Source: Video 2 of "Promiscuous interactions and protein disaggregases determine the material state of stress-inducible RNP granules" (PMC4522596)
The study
The authors ask what material state protein and RNA-protein assemblies have in living cells. One of their tools is 1,6-hexanediol, an aliphatic alcohol thought to interfere with weak hydrophobic interactions. Here they test it on the prion domain of the yeast prion protein Rnq1 (Rnq1PD).

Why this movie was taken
It is the washout part of the hexanediol test. Living budding yeast express Rnq1PD fused to sfGFP (green, shows where Rnq1PD is). The label in the frames reads Rnq1PD [pin-], meaning cells without the background prion [PIN+]. Cells were first kept for 1 h in 10% 1,6-hexanediol with 10 µg/ml digitonin, which makes them permeable; hexanediol was then replaced with normal growth medium. Single panel, wide-field fluorescence, deconvolved, shown as projections of 8–14 images. The printed clock runs from 0.0 to 72.0 min over 37 frames, about 2 min apart. It is not stated whether 0.0 min is just before or just after the medium change. Scale bar probably 5 µm, as in the related figure.

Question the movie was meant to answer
Does the distribution of Rnq1PD-sfGFP in the cells change after hexanediol is removed, and if so, how and when?

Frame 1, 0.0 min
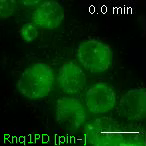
These budding yeast carry the prion domain of Rnq1 fused to sfGFP, so the fluorescence reports where that domain sits. Rnq1's prion domain is rich in glutamine and asparagine, with little stable fold. In [PIN+] cells, pre-existing Rnq1 amyloid templates new molecules into the prion form. These [pin-] cells lack that template, so any assemblies must arise without inherited seeds, probably through many weak, reversible contacts. Hexanediol is thought to disrupt such contacts, while digitonin lets it through the plasma membrane. The washout asks whether Rnq1PD redistributes once that solvent stress is lifted.

At this point most Rnq1PD is dispersed: the fusion protein fills the cytoplasm as a smooth haze in nearly every cell. It is weaker in large rounded regions, probably vacuoles, which squeeze the cytoplasm into a ring or crescent in several cells. A few cells hold small, faint puncta, possibly residual or newly forming clusters, but these contain little of the total signal. The cells still retain the protein despite permeabilisation. The dispersed state fits hexanediol having dissolved assemblies, but without a pre-treatment frame this movie cannot show that they existed before, and the medium change may or may not have happened yet.

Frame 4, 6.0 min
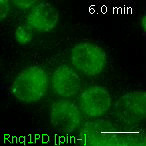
Rnq1PD stays dispersed through these first 6 minutes: the cytoplasm of nearly every cell keeps its smooth haze around the vacuoles, with no sustained move of protein into assemblies. The few puncta do not build up. One fades from the cell at the upper edge of the central group, and another, in the crowded cells at its lower end, lasts to about 2 min and is then lost. In the largest cell, a spot is bright near the middle at 4 min, and one sits at the cell edge at 6 min. This could be a single small cluster diffusing across the cell, or two short-lived ones; 2-minute sampling cannot separate these.

Such turnover suggests small, mobile or unstable clusters rather than fixed remnants, though clusters could also be missed between frames. If hexanediol is already gone, contacts between prion domains are probably permitted again but few nuclei have become stable, as expected without [PIN+] seeds. Slow solvent clearance would look the same.

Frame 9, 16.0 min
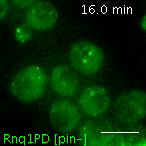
Rnq1PD is now starting to assemble in several cells at once, which suggests the cytoplasm again permits contacts between prion domains. From 8 to 12 min, the cell at the top of the central group shows only faint, changing specks, but two distinct foci are present at 14 min and two brighter ones plus weaker specks at 16 min. Small foci also appear in neighbouring cells by 14–16 min, and the small cell near the upper left carries bright ones. Most protein remains in the cytoplasmic haze, so this is an early stage.

The delay and the cell-to-cell differences fit gradual hexanediol clearance followed by nucleation from the dispersed pool, probably at several sites per cell. A delayed stress response to the treatment could also contribute. In the largest cell, a focus is present in every frame from 6 to 14 min but in shifting positions, favouring one mobile cluster over the short-lived ones considered earlier. Whether these foci are liquid-like or solid cannot be told from this.

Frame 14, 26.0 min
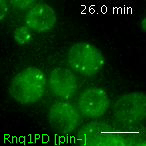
Rnq1PD keeps assembling, and foci are now present in most cells, so the contacts that hexanediol was meant to block are probably forming again without [PIN+] seeds. The cell at the top of the central group goes from two main foci at 16 min to about five at 24 min and four at 26 min, many near its edge. The haze still holds most of the protein, and it is not being drained: since 12 min it has brightened by about 13–36% in the central-group cells, unevenly from cell to cell. New or newly fluorescent Rnq1PD probably joins the pool as cells recover in growth medium, though a change in cell shape or focus could add to this.

The foci are mobile: they change position within 2 min, so the cytoplasm is not a rigid gel at this scale. In the small cell near the upper left, several foci give way to one dominant focus by 22–24 min. Coalescence, or growth of one focus while others dissolve, could explain this. In the largest cell, two foci lie side by side at 26 min, but fusion is not seen. Counts also fall in some cells, such as the largest cell's right-hand neighbour after 22 min, so individual foci may still be unstable.

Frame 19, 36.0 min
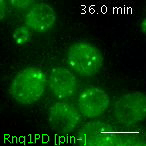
Rnq1PD assembly has shifted from mainly forming new foci toward enlarging existing ones, although the cytoplasmic haze still holds most of the protein. The cell at the top of the central group keeps about three to five main foci, and several are brighter by 34–36 min. Continued recruitment, coalescence or both could do this. Assembly also remains uneven: the largest cell's right-hand neighbour, whose foci had dwindled, regains several weak ones from 30 min, and the cell below it gains a clear focus at 28 min.

In the small cell, the dominant focus persists while travelling around the periphery to the opposite side by 34 min, probably confined to cytoplasm around the vacuole. Such movement shows that the assembly is not anchored, but says little about its internal fluidity. In the largest cell, one or two foci sit from 28 to 32 min in a slight bulge of the edge facing the right-hand neighbour, perhaps a nascent bud; a brighter single focus there at 32 min replaces two close ones and is a candidate merger. Clustered foci then look like one bright spot at 34 min but two touching spots at 36 min, so overlap or a transient encounter is as plausible as fusion.

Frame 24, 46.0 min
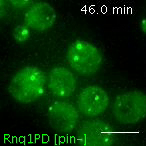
Rnq1PD assemblies are coarsening in the brightest cells, where fewer, larger foci now hold the condensed protein while the cytoplasmic haze persists. The cell at the top of the central group goes from three main foci at 36 min to an elongated pair plus weaker spots at 38 min, then to two enlarged, rounded foci from 42 min. Its summed focus signal rises by at least about a quarter by 46 min while its haze hardly changes, so merging or exchange among existing foci cannot be the whole explanation: the foci must also take in dispersed or newly supplied Rnq1PD. Coalescence probably contributes too, but no merger is resolved.

Contact does not guarantee fusion: the two foci touching in the largest cell at 36 min are followed by separated foci at 38–40 min, favouring overlap or a transient encounter. The small cell shows two foci at 38–40 and 44 min before one large focus at 46 min, so its earlier single focus was not a settled endpoint.

Assembly still lags elsewhere: the largest cell's right-hand neighbour has only weak specks until one focus brightens at its lower edge by 46 min. Roundness could suggest liquid-like behaviour, but foci this small look round near the resolution limit.

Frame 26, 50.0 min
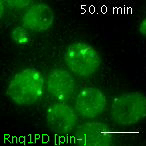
Rnq1PD assembly has entered a phase of movement and encounter more than new formation: most cells keep one or two main foci, and the cytoplasmic haze remains. In the cell at the top of the central group, two foci are apart at 46 min, side by side at 48 min and apart again at 50 min. Either they met without fusing, or they only overlapped in projection.

The small cell's single large focus at 46 min becomes two well-separated foci at 48 min and an elongated pair at 50 min, so it was probably two overlapping assemblies, and drops in count alone are weak evidence for coarsening. The largest cell gives a better candidate: a small speck beside its upper focus disappears by 50 min as that focus looks fuller, fitting coalescence or dissolution and recapture.

Mobility differs too. The largest cell's right-hand neighbour keeps its focus at the lower edge, perhaps tethered or confined there, while in the next cell down to the right the brightest focus occupies a different place in each frame. The hollow look of some foci may come from deconvolution.

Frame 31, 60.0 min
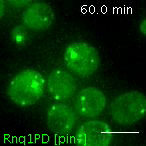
Rnq1PD assemblies are coarsening further in the brightest cells, while small foci keep appearing beside a dispersed pool that shows no sign of depletion. The cell at the top of the central group replaces its two main foci at 50 min with one large focus at 52 min, which remains the only large one through 60 min. The small cell shows the approach step by step: three foci at 52 min, two at 54 min, an elongated touching pair at 56 min, then one focus at 58 and 60 min. This is the strongest case for coalescence so far, although the joining itself falls between frames and overlap or dissolution remains possible.

Loss without a clear merger also occurs: in the largest cell, the lower of two large foci, still bright at 52 min, is gone at 54 min, with only weak specks nearby. It may have dissolved, broken up or joined the upper focus.

Large assemblies do not stop new ones: the top cell gains weak specks from 56 min, and the largest cell has several peripheral foci around its main one at 60 min. These are probably fresh nuclei, or small clusters not detected earlier. The largest cell's right-hand neighbour keeps its lower-edge focus, which shifts by about 1.3 µm along that edge, while a second moves along the periphery, so the lower focus is loosely confined rather than fixed.

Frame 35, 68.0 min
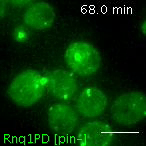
Rnq1PD assemblies continue to coarsen in the brightest cells while the dispersed pool persists. In the largest cell, a large focus and a smaller one at the edge facing its right-hand neighbour are still separate at 64 min. By 66 min one large focus sits at that edge, and it is still there at 68 min with a smaller focus close beside it. Coalescence is likely, though overlap or dissolution and recapture remains possible.

A lobe of haze also appears beyond this edge from 66 min and is brighter at 68 min. Foci have sat in a slight bulge on this same side since 24 min, so a bud that was already present, now larger or rotated into view, is a reasonable guess, with the large focus near its base. A shift of the neighbouring cell so that the two overlap would look similar.

The cell at the top of the central group and the small cell each keep one large focus in every frame, so these single foci now look more stable than earlier overlaps. Smaller specks still come and go. In the next cell down to the right, two foci separate to opposite sides by 64 min, then lie close together at 68 min. The neighbour's lower focus still moves only along its edge, fitting loose peripheral confinement.

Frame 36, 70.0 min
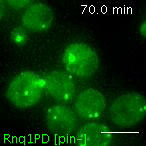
Rnq1PD assemblies mainly move and meet over these 2 minutes, and the balance between large foci and the dispersed pool hardly changes. In the cell down to the right of the largest cell's neighbour, two close foci at the upper edge are replaced by a similar pair at the lower edge, still separate. If they are the same two, they crossed about 3 µm, perhaps linked together or carried by cytoplasmic flow or by rotation of the cell. They have not visibly fused within these 2 minutes, but this interval is too short, and their depth too uncertain, to say that contact does not lead to fusion.

In the largest cell, the smaller focus beside the large one is no longer separate. The large focus now has an extension toward the cell interior, and another focus lies mid-cell. The companion may have joined or overlapped it, or moved inward, so this does not strengthen the case for coalescence.

The cell at the top of the central group and the small cell keep their single large foci, which shift position without splitting.

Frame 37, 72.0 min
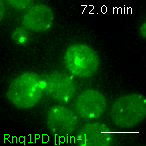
Rnq1PD assemblies are still meeting and rearranging as the movie ends. In the cell down to the right of the largest cell's neighbour, the paired foci at the lower edge are replaced by one slightly elongated focus, so they may have coalesced; overlap remains possible.

In the largest cell, two smaller foci now form a faintly linked chain leading inward from the large edge focus. They may be separate clusters lined up in cytoplasm beside a vacuole, or one focus that moved while the image stack was being taken. The chain is therefore not evidence for fibres. The haze lobe beyond this edge has extended to meet the right-hand neighbour, so a bud and an overlapping cell cannot be told apart.

Over 72 min, Rnq1PD went from mostly dispersed to visible foci in most cells, without [PIN+] seeds, and a few cells came to hold one dominant assembly. Much protein remains dispersed, and the haze is about 10–55% brighter than in the first minutes, so growth of the foci did not exhaust the pool and new or newly fluorescent protein probably entered it. This fits assembly resuming as hexanediol clears, but does not show whether the foci restore a pre-treatment state or are liquid.

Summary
Rnq1PD is a flexible, glutamine/asparagine-rich domain whose molecules can associate through many weak contacts; hexanediol is thought to weaken these. At 0 min, Rnq1PD-sfGFP is mostly dispersed in the cytoplasm, around probable vacuoles, with only a few faint puncta that do not build up through 6 min. Sustained foci appear in several cells at 14–16 min and in most by 24–26 min, when the cell at the top of the central group has about four. From about 30–36 min, existing foci brighten. By 46 min that cell has two enlarged foci, and from 52 min a single large one; the small cell keeps one large focus from 58 min. The dispersed haze does not fall as the foci grow: it starts to brighten at about the time foci appear and ends roughly 10–55% brighter, depending on the cell. Recruitment from this replenished pool must contribute; coalescence and transfer from dissolving foci probably do too, but no merger is resolved. Other cells lag and keep small, mobile foci. At 72 min much Rnq1PD is still dispersed, so assembly is partial and uneven, and occurs without [PIN+] seeds.

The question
Yes, the distribution changes: Rnq1PD moves from a mostly dispersed state into cytoplasmic foci, which multiply and then enlarge into fewer, larger assemblies in some cells. The frames at 0, 14–16, 26, 46, 52 and 72 min show this. The movie answers whether and how the pattern changes clearly, but when only partly, because 0 min is not tied to the medium change. On its own it has no pre-treatment frame and no control kept in hexanediol. The companion Video 1 partly fills this gap in other cells: some untreated [pin-] cells hold large, bright Rnq1PD assemblies; with hexanediol and digitonin these lose over nine-tenths of their bright signal within about 20 min and do not recover by 31.5 min, leaving a few small puncta, whereas medium-treated [pin-] cells and hexanediol-treated [PIN+] cells keep theirs. Hexanediol removal is therefore the likely trigger, and the faint early puncta could be residues. Recovery from stress or from digitonin could still contribute: in yeast, 5% hexanediol alone alters the cytoskeleton and induces Hsp104 foci (PMC10376917). Foci end up in most cells here, but only in some untreated cells of Video 1, so they may not simply restore the earlier state. The movie does not show whether they are liquid or solid.

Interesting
1. Assembly is uneven between cells. The small cell has bright foci by 16 min, while the largest cell's right-hand neighbour has no lasting bright focus until about 46 min. Rnq1PD concentration, permeabilisation or chaperone activity could differ (difference clear, cause a guess). Test: relate onset to initial sfGFP level and a permeability dye, and vary Hsp104.

2. Foci meet with different outcomes. In the top cell, two come close at 48 min and are apart at 50 min with their combined signal unchanged; in the small cell, a pair touches at 56 min and is one focus from 58 min. Foci may be viscous or partly solid, or merely overlap in projection (low to moderate confidence). Test: fast 3D imaging, FRAP, and a second hexanediol pulse on young and old foci.

3. The dispersed pool brightens while the foci grow (rise clear, cause a guess). Renewed synthesis or sfGFP maturation could raise Rnq1PD past the level needed for assembly, alongside hexanediol loss. Test: repeat the washout with cycloheximide.

4. In the largest cell, foci repeatedly occupy a bulge facing its right-hand neighbour (24, 28–32 and 42–44 min), and from 66 min a large focus sits there as a haze lobe extends beyond it. This could be a bud with the focus near its neck, which would bear on inheritance, or an overlapping cell (low confidence). Test: image a septin or bud-neck marker and follow division.

